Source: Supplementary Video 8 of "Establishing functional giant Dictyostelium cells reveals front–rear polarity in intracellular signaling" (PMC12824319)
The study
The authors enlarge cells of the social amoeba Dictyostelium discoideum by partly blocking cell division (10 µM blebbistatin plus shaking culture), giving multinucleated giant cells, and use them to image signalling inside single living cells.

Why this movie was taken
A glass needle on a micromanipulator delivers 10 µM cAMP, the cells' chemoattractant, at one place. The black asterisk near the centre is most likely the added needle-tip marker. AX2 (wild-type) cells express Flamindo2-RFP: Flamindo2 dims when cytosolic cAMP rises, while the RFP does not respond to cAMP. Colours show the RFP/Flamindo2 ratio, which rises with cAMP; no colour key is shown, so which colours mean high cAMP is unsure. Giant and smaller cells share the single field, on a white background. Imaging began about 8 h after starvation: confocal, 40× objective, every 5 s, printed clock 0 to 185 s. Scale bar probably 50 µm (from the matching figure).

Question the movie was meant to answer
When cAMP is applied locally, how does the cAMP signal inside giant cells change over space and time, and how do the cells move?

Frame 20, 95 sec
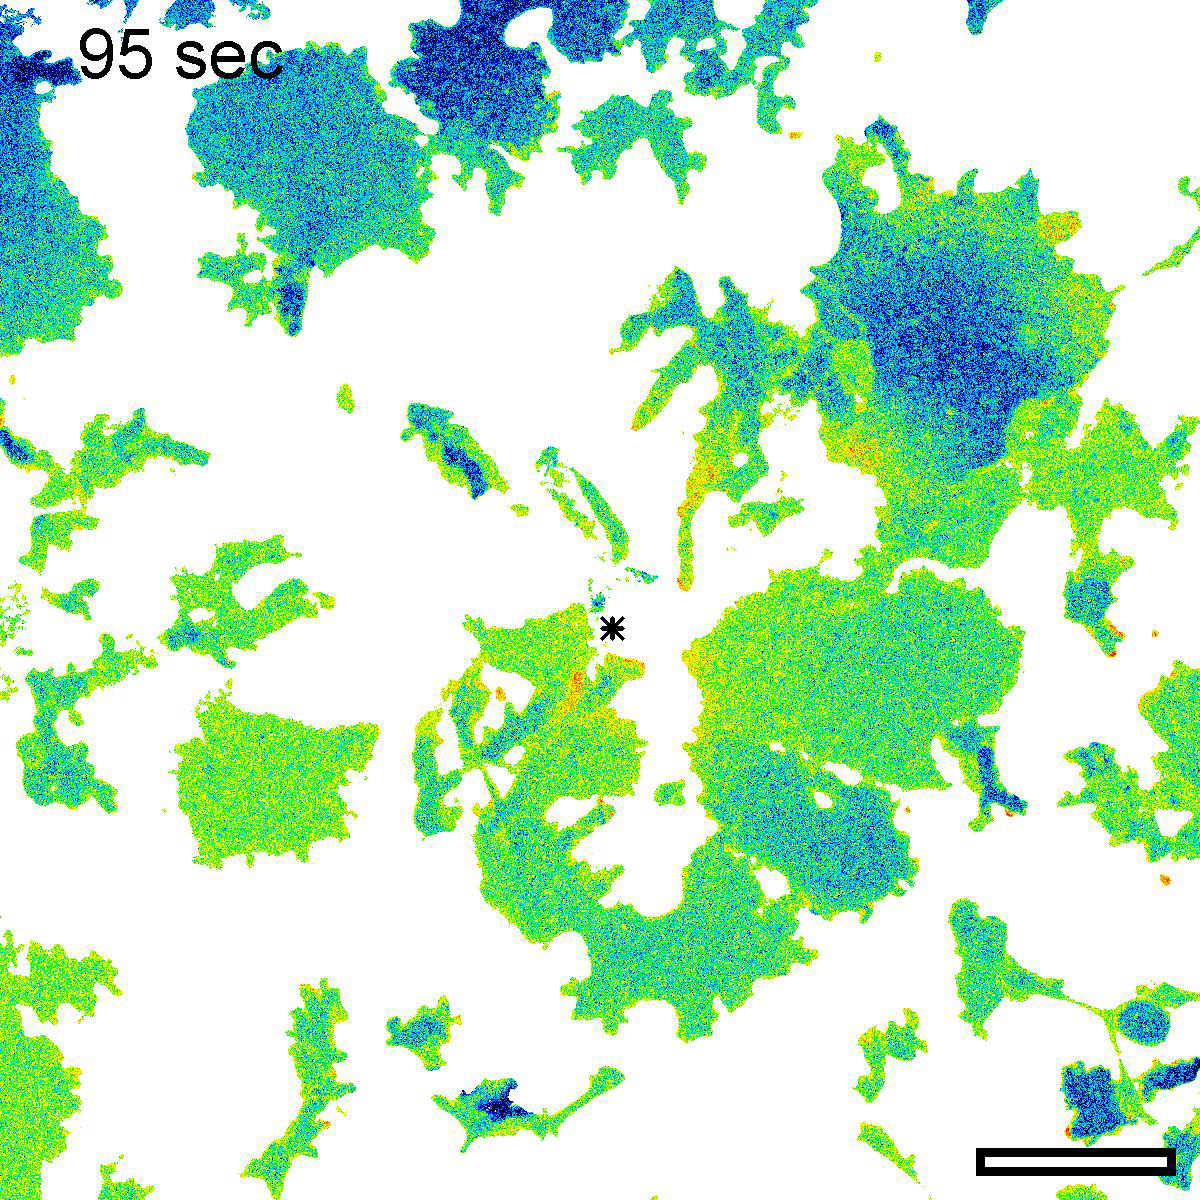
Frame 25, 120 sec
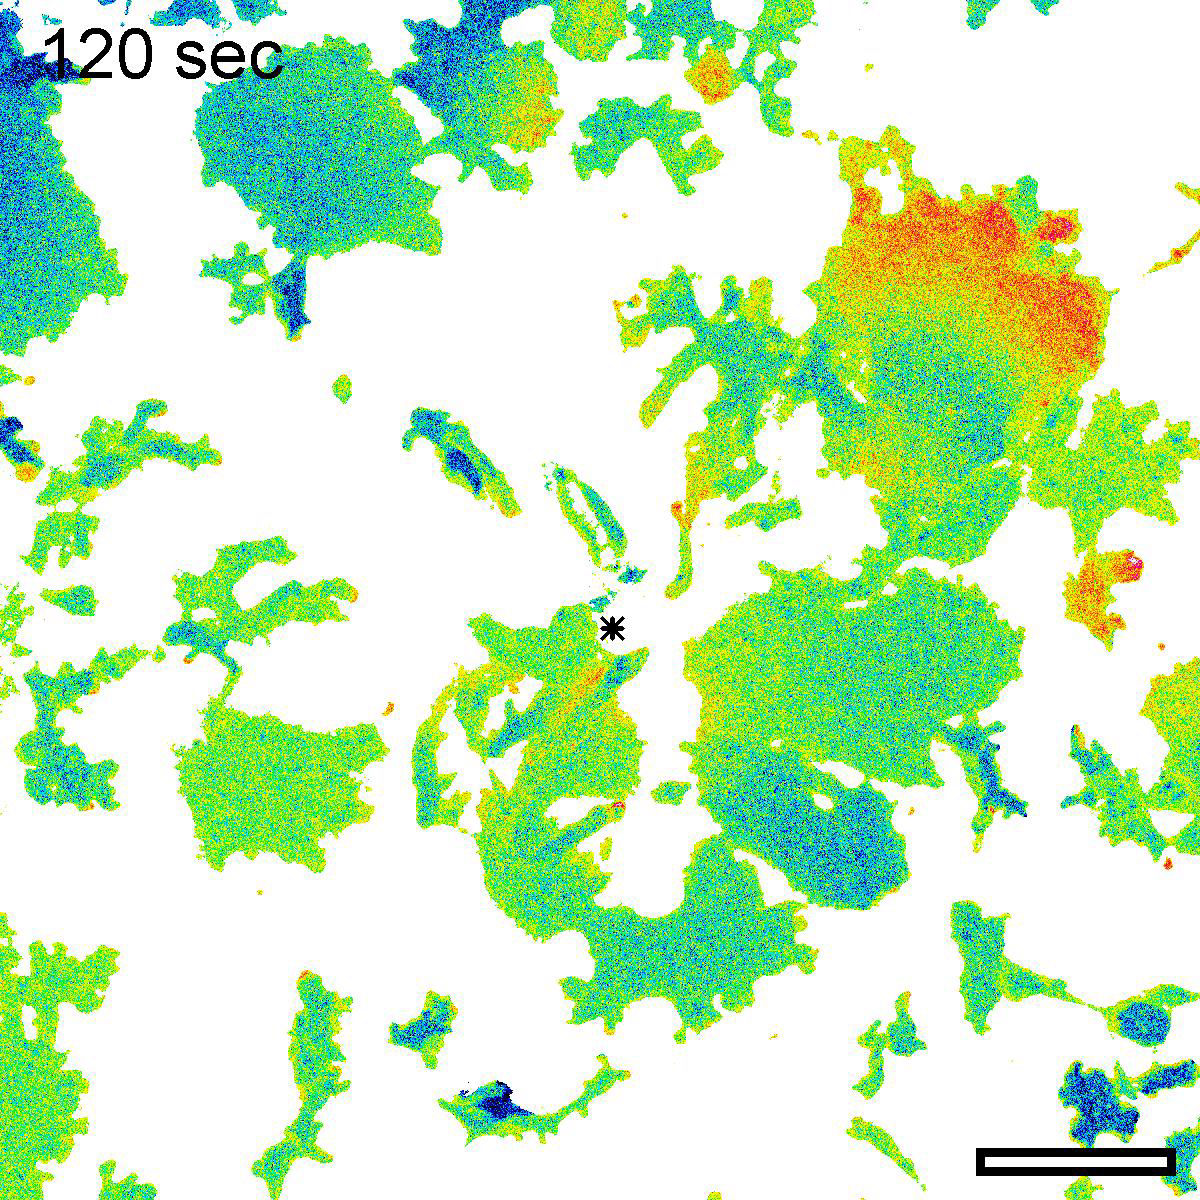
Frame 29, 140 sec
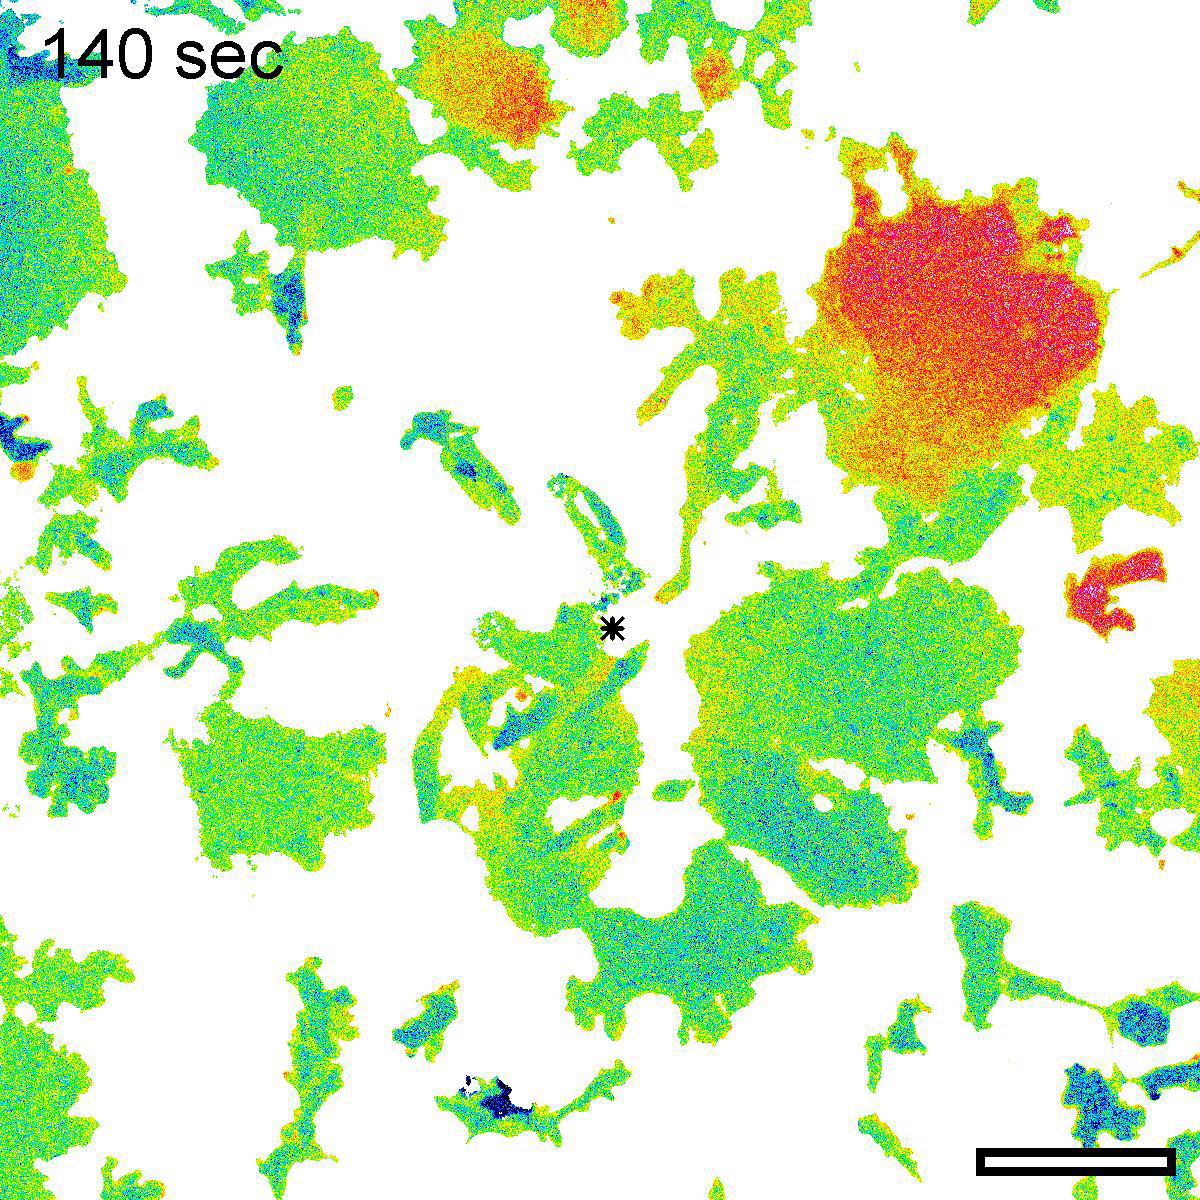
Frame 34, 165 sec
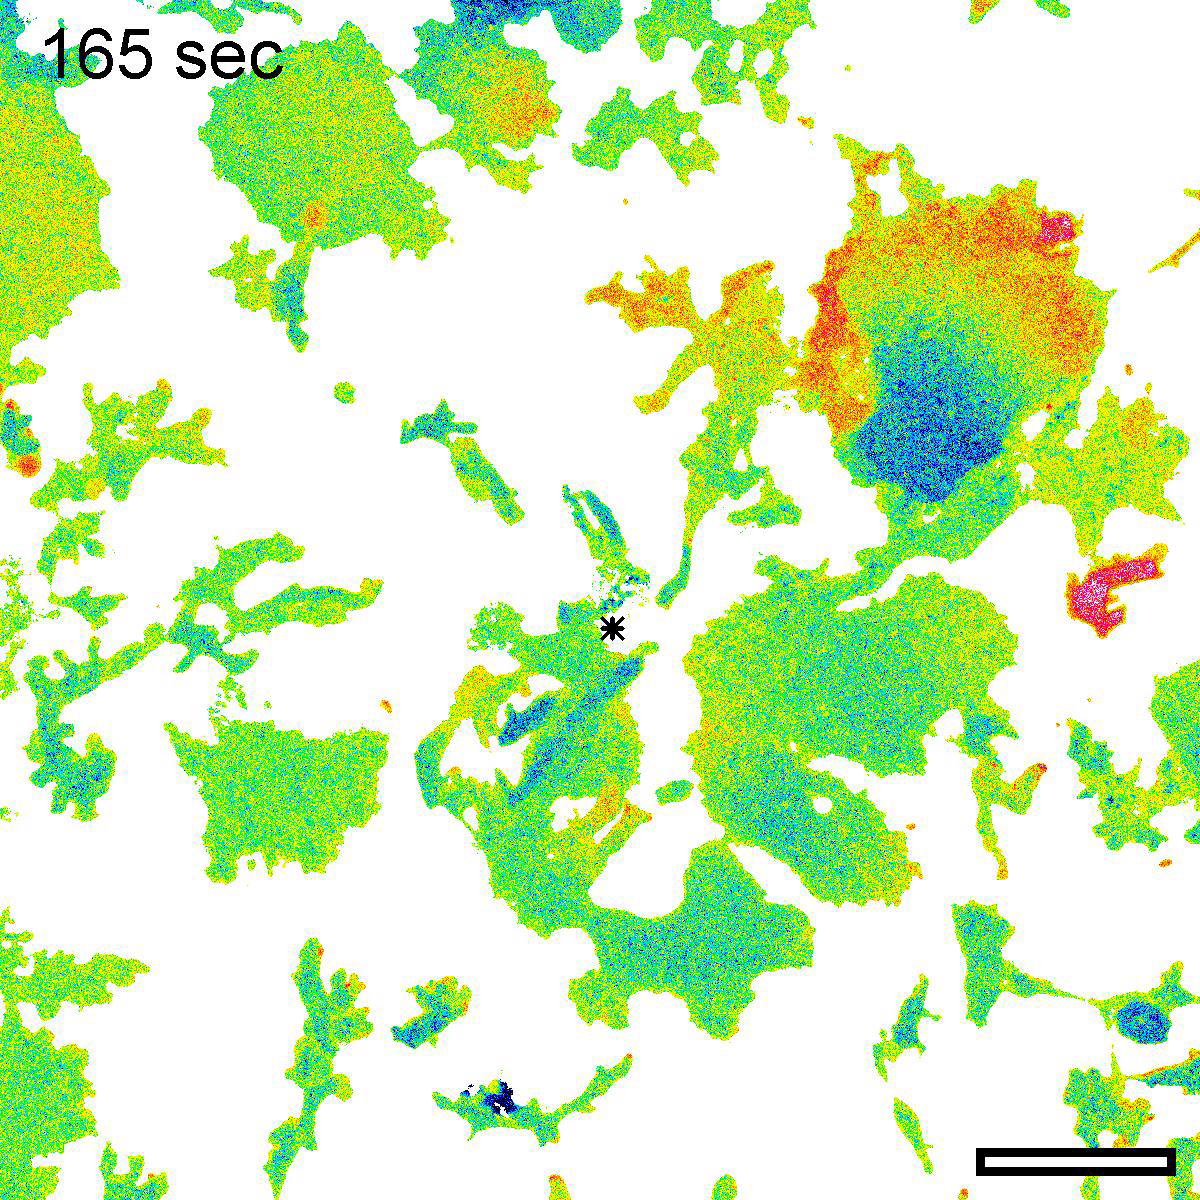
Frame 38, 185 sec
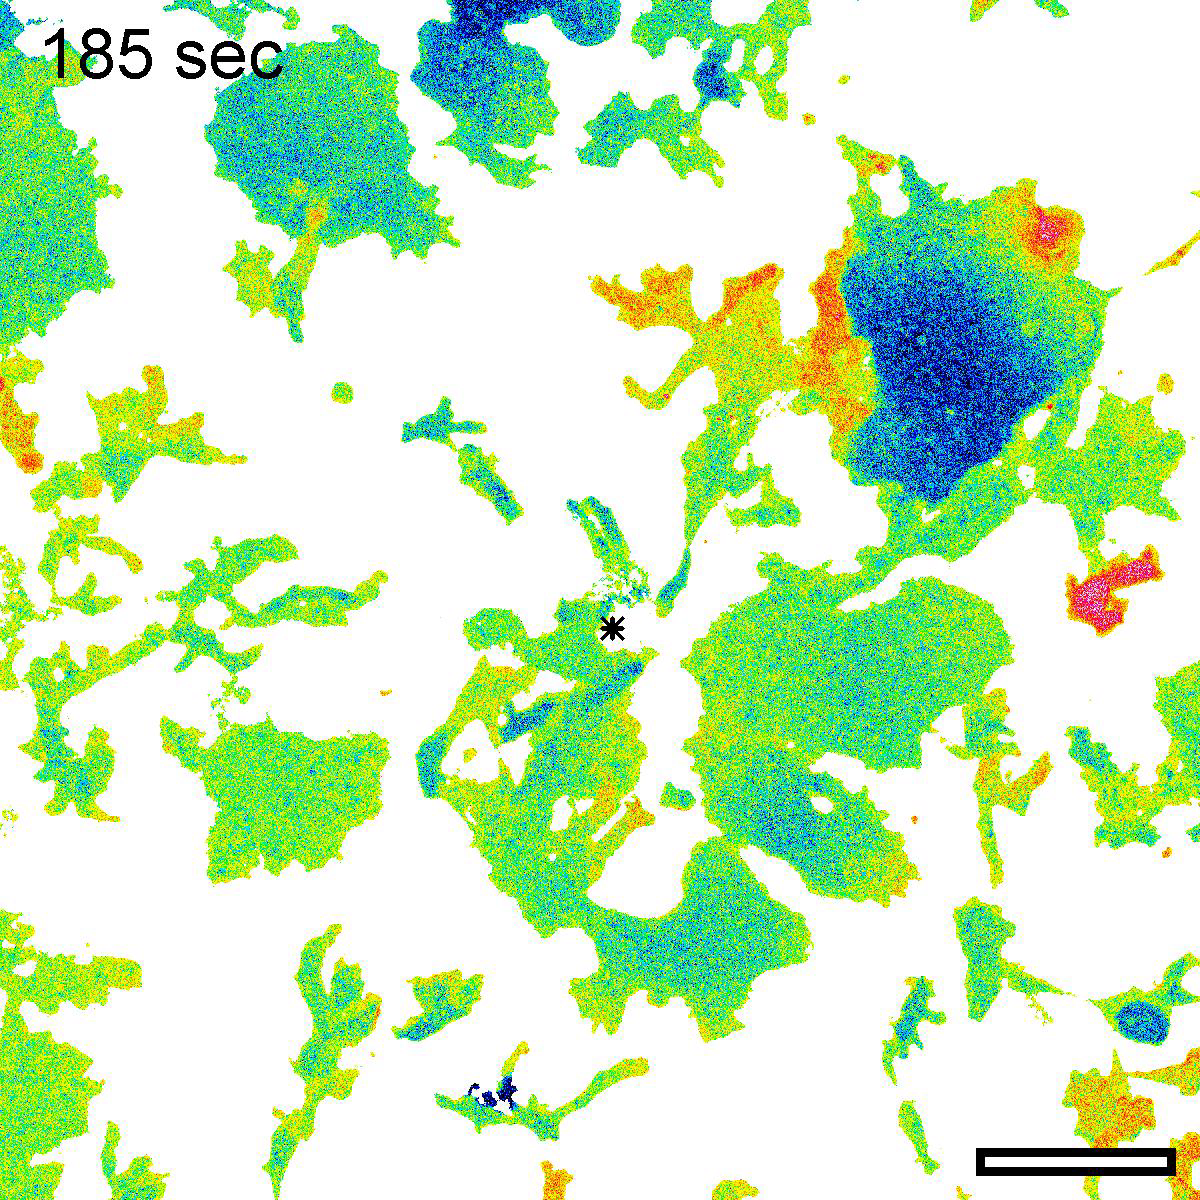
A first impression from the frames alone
First in, last out: clearance retraces the pulse backward to where it began. Seen: in the large giant the main high-ratio zone starts at the far margin (95-105 s) and reaches the needle-facing end by about 140 s. The low zone then starts at the needle-facing end (150-160 s) and sweeps back toward the far margin. The first distant giant shows the same order more weakly: it fills from the margin facing the large giant and keeps its last high zone there. Established: in a simple travelling excitable pulse, the back follows the front in the same direction, so the first region to rise recovers first. Inference (assuming the ratio scale runs low to high): these giants may behave as a fixed, membrane-anchored cAMP source feeding a diffusing pool, limited by breakdown, and not as a wave crossing the cytoplasm. Ordinary small cells could not reveal this order. Only two cells show it, and the far margin also reaches the highest level, so it would cross any fixed threshold last.

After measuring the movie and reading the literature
CAMP pulse clears backward, as paper already reports
In three of six giant amoebae measured, one of them only moderately, the internal cAMP signal drained back toward the side where it had mainly started, an order the source paper already reports for its giant cells and that other cells did not follow.

The tests that would settle the cause could not be run: raw ratios, several pulses per cell with the needle moved, extracellular cAMP imaging, and a breakdown mutant. What follows concerns order only, in six giants with one pulse each.

Three of the six drained back toward the side where the signal mainly began: the main giant's core, the top giant, and more moderately the upper-left giant. The left-edge giant ran weakly the other way, Video 4 clearly did (rho +0.68), and Video 3 was unresolved on its saturated display.

In the main giant's core the effect is more than a bright region crossing a threshold last. Judged against each region's own peak, first to half-rise is last to half-fall (rho -0.956, 40 of 48 tiles), also among tiles of nearly equal amplitude. But this depends on leaving out weak tiles: pooling everything in the box, neighbours included, removes it, and the whole cell in Video 9 gives only -0.36, with gradients at right angles. A needle-facing lobe of the same cell rises early and is cleared first. So there are two starting sites and the signal withdraws to the stronger one only. Fall is not a simple rewind of rise.

The first reader proposed a fixed margin source feeding a diffusing pool limited by breakdown. In a one-dimensional model with constant breakdown this never reversed. With a step-up in breakdown it did, but it matched the measured lags and fairly even peak only with a saturating sensor. The idea is possible, not supported, and the movie cannot distinguish it from clearance that starts at one end.

The source paper already owns the observation. Its text reports front-to-rear rise and rear-to-front fall, Fig. 2b shows it, and Supplementary Fig. 8 maps normalised half-times. Fig. 4 shows this very cell, with rises circled at both ends and the fall at the needle-facing end. The paper also reports cells where rise and fall sites coincide and four pulses with diverging directions. It proposes vesicle-linked clearance at the rear. No closer report appeared in my searches; other papers were seen as abstracts only.

What remains new is small: amplitude-matched half-times for this giant, its first-in first-out lobe, the mixed neighbours, and the limit on the fixed-source idea.

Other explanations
1. Fixed margin source, diffusion, breakdown (first reader). With CONSTANT breakdown my 1-D model never reversed: 0 of 127 runs with adequate rise lag and a finite result; another 268 runs never half-fell in the window. With a breakdown STEP and a source that may fade, the sign reversed even with a linear sensor (127 runs), but measured lags plus a fairly even peak (far/near >0.6) were matched in 0 of 448 linear and 68 of 1344 saturated-sensor runs. Not excluded. About 20%.
2. Travelling excitable pulse of fixed duration. Contradicted in the main core, compatible with Video 4. Graded duration would still fit. About 5% for the fixed form here.
3. Outside field: relayed extracellular cAMP sets on and off times. For: giants nearer the upper right rise earlier across the field. Against a simple wave from the upper right: the top giant rises first at its lower right, facing the large giant. Not imaged. About 15%.
4. Colour scale, threshold or sensor artefact. Amplitude matching and power transforms keep the sign, but saturation could still delay apparent fall. About 5% as whole cause.

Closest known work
- PMC12824319 (source; the only paper opened): same order, same cell, explained by rear clearance. Left as new: amplitude-matched half-times for this giant, the first-in first-out lobe, the mixed neighbours, and the model limit.
- PMC5391016, cAMP nanodomains set by breakdown enzymes (abstract in search only): no rise and fall order in giant amoebae.
- PMC4872880, slow cAMP diffusion in heart cells (abstract only): different system.
- PMC5445419, adenylyl cyclase mRNA at the rear of chemotaxing Dictyostelium (abstract only): rear polarity, no cytosolic cAMP timing.
- PMC8942472, cortical waves in electro-fused giant Dictyostelium (abstract only): not cAMP.

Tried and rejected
- Pooling all main-giant tiles, neighbours and lobe included: no correlation; reported as counter-evidence.
- First 1-D model unstable at D = 400; replaced by an implicit solver.
- Model hits in a check looked supportive, but the extreme ones were saturated, so linear and saturated sensors were split in a check.
- Repeated or spliced frames: no step in frame-to-frame differences.
- Video 10 as a moved-needle test: no usable pulse.

